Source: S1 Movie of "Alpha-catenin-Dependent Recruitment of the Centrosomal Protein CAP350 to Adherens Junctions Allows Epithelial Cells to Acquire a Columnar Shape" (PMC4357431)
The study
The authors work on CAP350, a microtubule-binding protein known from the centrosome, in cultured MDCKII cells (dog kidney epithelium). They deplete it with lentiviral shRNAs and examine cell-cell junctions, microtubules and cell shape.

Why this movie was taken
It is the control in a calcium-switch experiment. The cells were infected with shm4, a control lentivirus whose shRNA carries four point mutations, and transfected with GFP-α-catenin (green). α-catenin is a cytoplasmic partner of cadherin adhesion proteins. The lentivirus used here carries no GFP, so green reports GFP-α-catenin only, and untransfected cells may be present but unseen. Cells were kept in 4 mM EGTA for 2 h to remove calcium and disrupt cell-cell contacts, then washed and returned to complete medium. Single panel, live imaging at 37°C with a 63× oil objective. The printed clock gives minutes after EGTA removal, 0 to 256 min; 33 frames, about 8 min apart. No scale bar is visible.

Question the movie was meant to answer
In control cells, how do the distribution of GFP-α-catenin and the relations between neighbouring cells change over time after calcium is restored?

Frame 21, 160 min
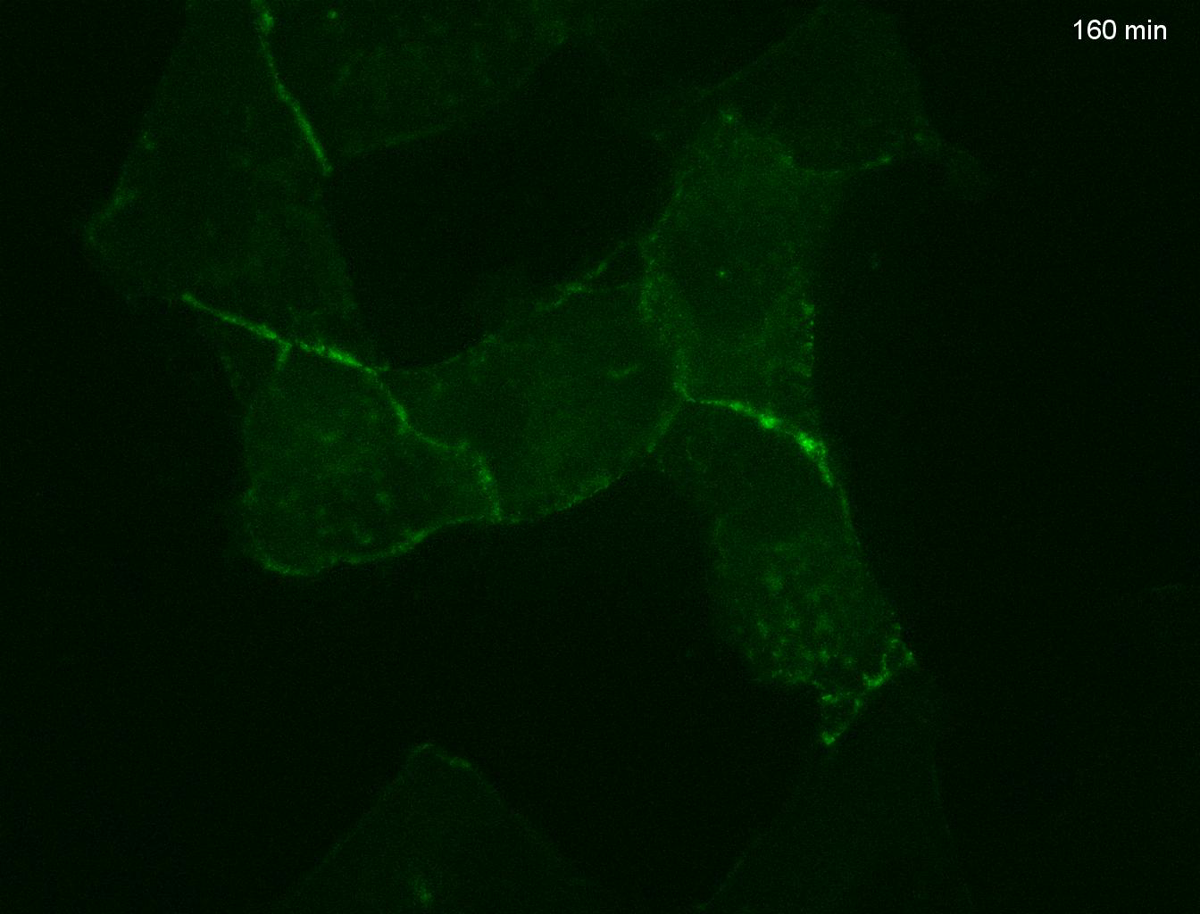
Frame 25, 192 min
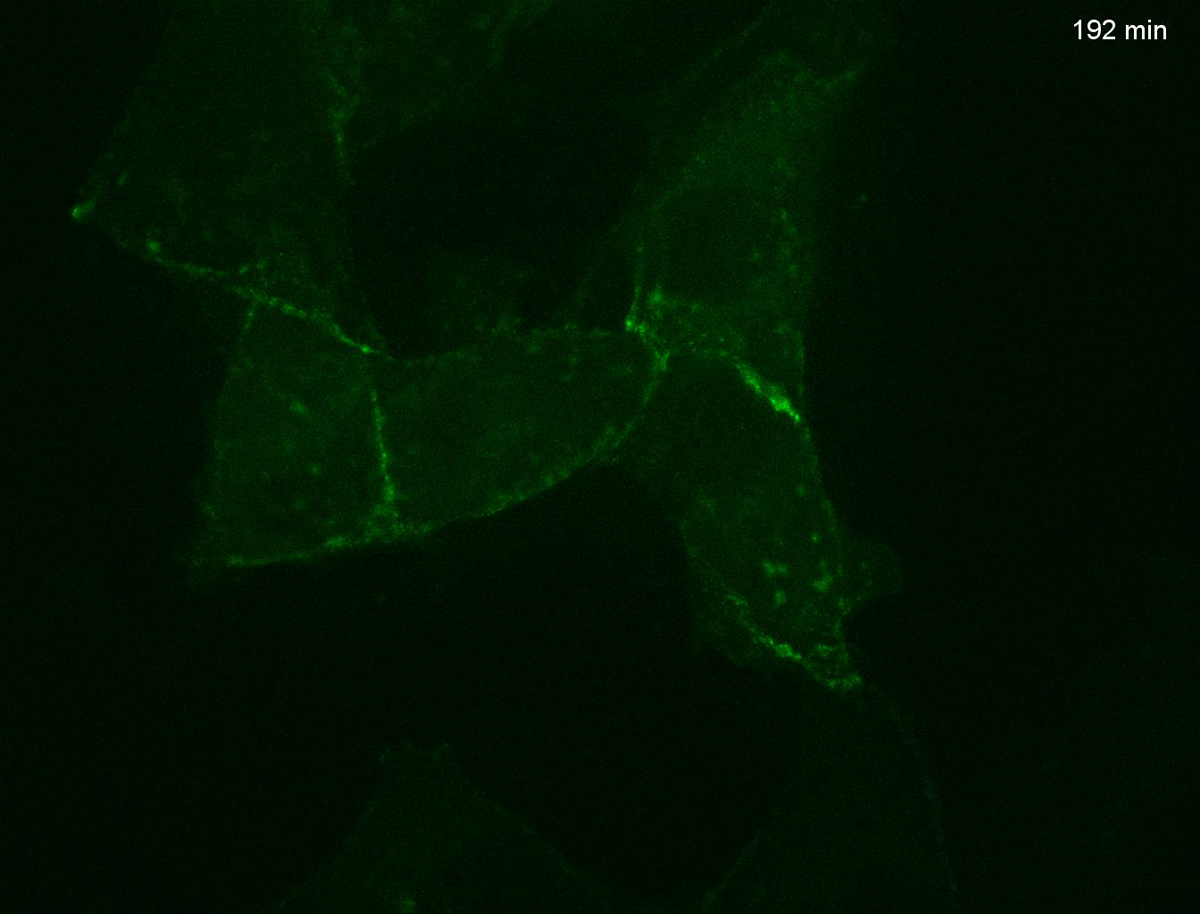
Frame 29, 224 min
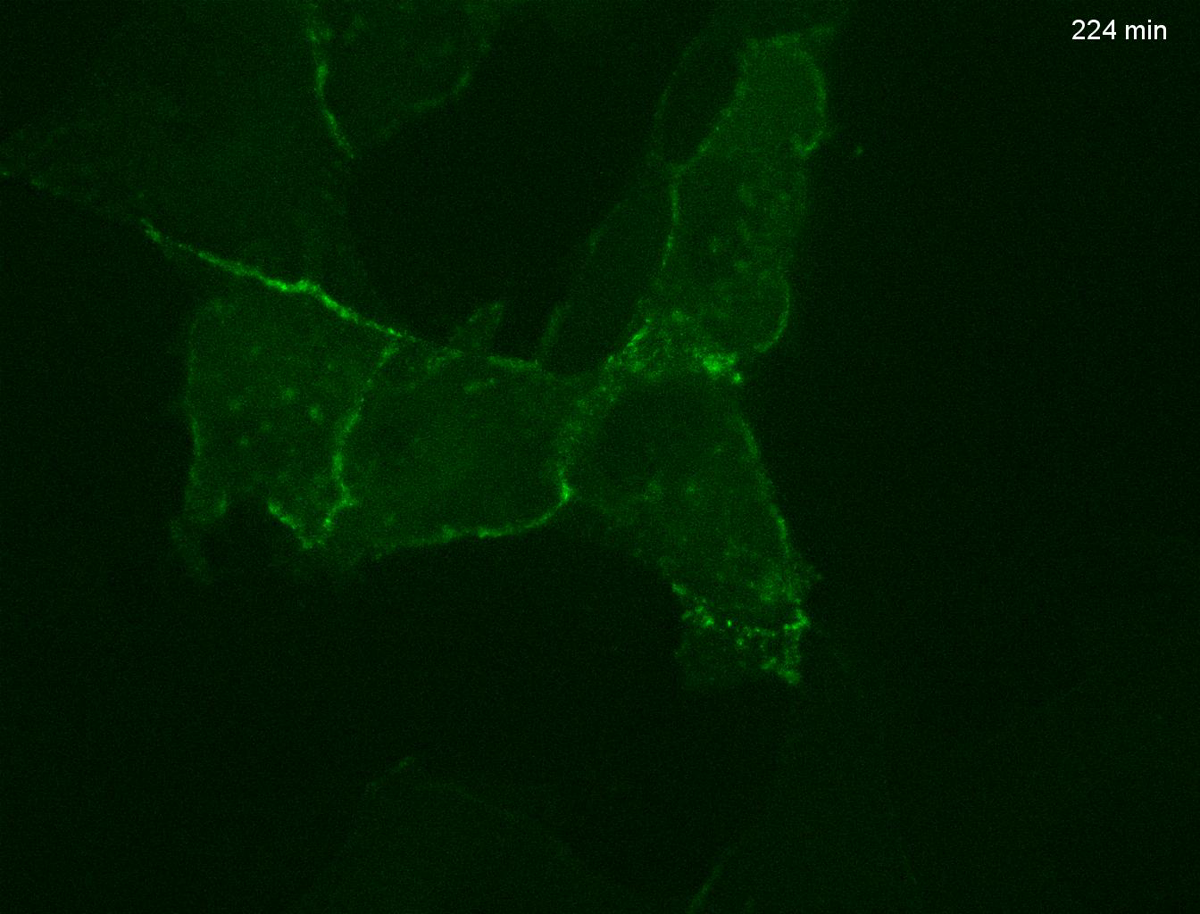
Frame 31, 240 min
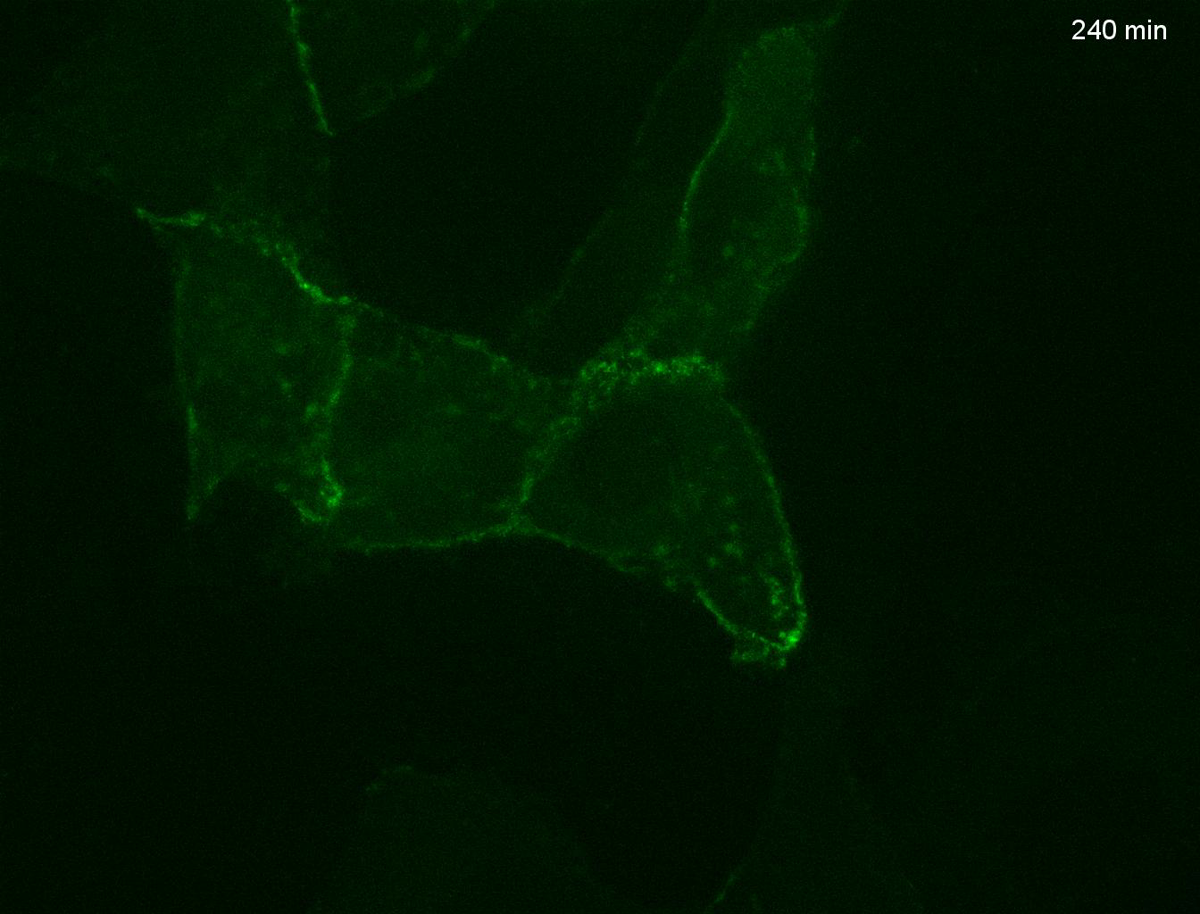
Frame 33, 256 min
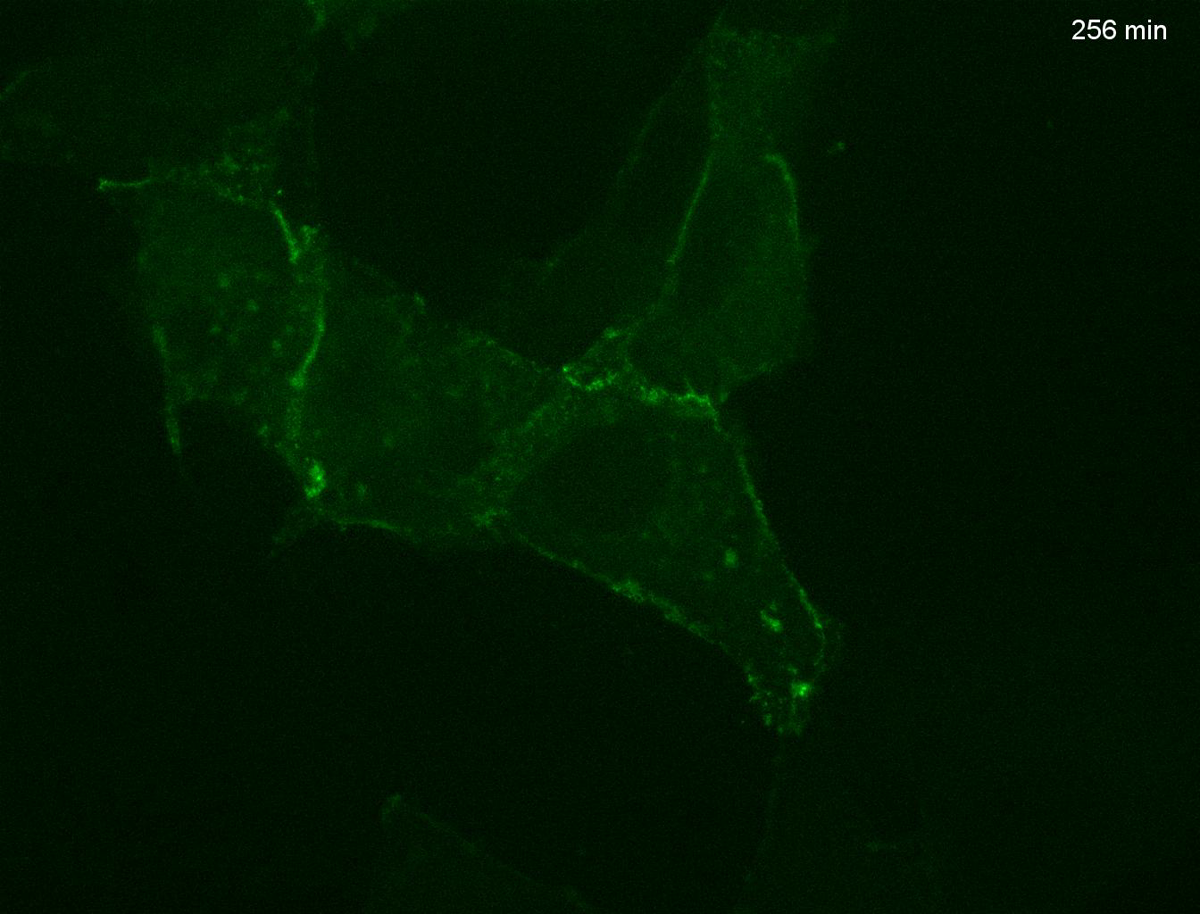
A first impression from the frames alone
The right-hand–upper right border disappears and a dim cell body lies alongside the right-hand cell: a possible unrecognised neighbour rearrangement. Seen: a border crosses between these cells until about frames 19-20, then becomes very weak and is not clear by frames 22-23. The brighter right-hand cell then reaches into territory the upper right cell held. A dim strip bounded by α-catenin lines runs beside it toward the middle cell while the middle–right-hand border shortens. Inference: the dim upper right cell may have slid down beside the right-hand cell, or the right-hand cell may have crawled over or under it, as part of an incomplete exchange among four cells. Fusion, or an unlabelled or weakly labelled newcomer, could look similar. The notes followed the strip but did not explain where the old border went.

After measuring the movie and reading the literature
One cell slides around its neighbour, staying attached
In one small island of kidney cells re-forming contacts after calcium return, a faintly labelled cell stretches down its brighter neighbour's side and appears to carry its body and nucleus there over about 1.5-2 hours; the border said to vanish stays visible throughout, and much of its shift is probably image drift.

What could not be tested comes first: there is one focal plane and no nuclear marker, so overlap and mechanism remain open, and the nuclear positions were placed by hand. Everything below concerns one cell pair in one island.

The first reader saw two things in this control calcium-switch movie: a border between the bright right-hand cell and the dim upper right cell fading around frames 19-23, and a dim strip later lying beside the bright cell. The second sighting is right; the first is not.

The border stays. Its alpha-catenin ridge is found in 20 of 20 frames from 14 to 33, moving up the image from y=294 to about 40; frames 24 and 33 are weakest, and lines drawn inside the bright cell also give small false ridges. Much of that travel is probably drift: a debris speck moves up about 130 pixels between frames 19 and 28, and relative to it the border shifts about 30 pixels, then holds still from frame 22. That the speck is stuck to the dish is an assumption.

The strip most likely belongs to the upper right cell. In frames 18-20 the bright cell's left flank has only a narrow edge halo; by frames 22-23 there is a dim zone 36-40 pixels wide, by eye continuous with the dim cell above. It is two to four times dimmer than the bright cell to the end, which argues strongly against fusion with mixing and against a lamella of the bright cell. Its brightness varies from 0.6 to 1.5 of the upper cell's and it has two lobes in frames 27-29, so a newcomer is not fully excluded. A dark oval, taken as the dim cell's nucleus, passes round the bright cell's apex into the strip; the line joining the two nuclei turns from about 60 to 119 degrees and shortens from 222 to 98 pixels, with an uncertain jump at frames 22-23.

The best account is that an attached cell extends down its neighbour's side and its body follows, the junction being kept. Whether it crawls or is pushed is untested. The middle cell's border with the bright cell shrinks as its border with the lower right cell grows, like the first half of a T1 exchange (by eye); completion is hidden by a mottled band after frame 29. The dim cell had touched the middle cell earlier.

The paper shows these frames in Fig 7A but does not mark or describe the event in the passages read; S3 Fig shows other cells. None of three other movies repeats it clearly. The nearest opened work measures T1 exchanges in epithelial colonies; related modes of movement are known. This is an ordinary behaviour, seen once.

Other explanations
1. Border truly disassembled: ridge in 20 of 20 frames speaks against it; f24 and f33 are the weakest; about 3%.
2. Fusion of R and U with mixing: R stays 2.0-4.1 times brighter than U and 2.3-3.6 times brighter than the strip in f22-33, with no trend to equality; about 1%.
3. Newcomer cell forming the strip or its lower lobe: continuity with U from f22 and similar brightness argue against; the isolated triangle at f21, the two-lobed strip in f27-29 and the 0.61-0.72 ratios in f25-26 argue for; about 10%.
4. Strip is a lamella of R: the strip is several-fold dimmer and separated from R by an alpha-catenin line, but a thin lamella can be dim; about 4%.
5. R crawls over or under U: local overlap is possible (blurred R apex f22-26, mottled band from f24) and cannot be excluded in one plane; may coexist with sliding.
6. Pure drift: can explain much of the border's apparent travel if the speck is fixed, but not the change in the nuclei's relative position or the new flank zone.

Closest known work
Nearest opened: PMC7850623 (passages), T1 transitions and cell elongation measured in epithelial colonies in culture. Same: neighbour change in cultured epithelium. Differs: larger colonies and averages, not one early calcium-switch island. Left as new: only this single-cell example with the junction followed throughout.
PMC8265563 (passages): review of cryptic lamellipodia and junction shortening/T1 as ways cells move on one another; same candidate mechanisms, not tested here.
PMC2779654 (passages): GFP-E-cadherin imaging; nontransformed IAR-2 cells form stable tangential junctions with contact paralysis, transformed cells overlap and change partners. Here a control MDCKII cell repositions with the junction kept.
PMC5161303 (passages): modelled walk-past, which starts like pair rotation and ends in separation; here no separation.
PMC8784505 (abstract only): cryptic lamellipodia in MDCK collectives.
PMC5997448 (abstract only): directional cell sliding in fly hindgut.

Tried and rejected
Column-by-column ridge criterion: not specific (interior control met it in 21-75% of columns) and not used. Connectivity label: joined through edge halo at f21 and therefore weak in general; flank width against f18/f20 used instead. Flank widths at y=220 after about f22 include R's dark nucleus and are not used. Nuclear in/out contrast: always lower inside by construction, so not evidence. Absolute intensity: fluctuates, ratios used. Seed-free nuclear tracking: not run. Physical sizes not given because no scale bar is in the movie.

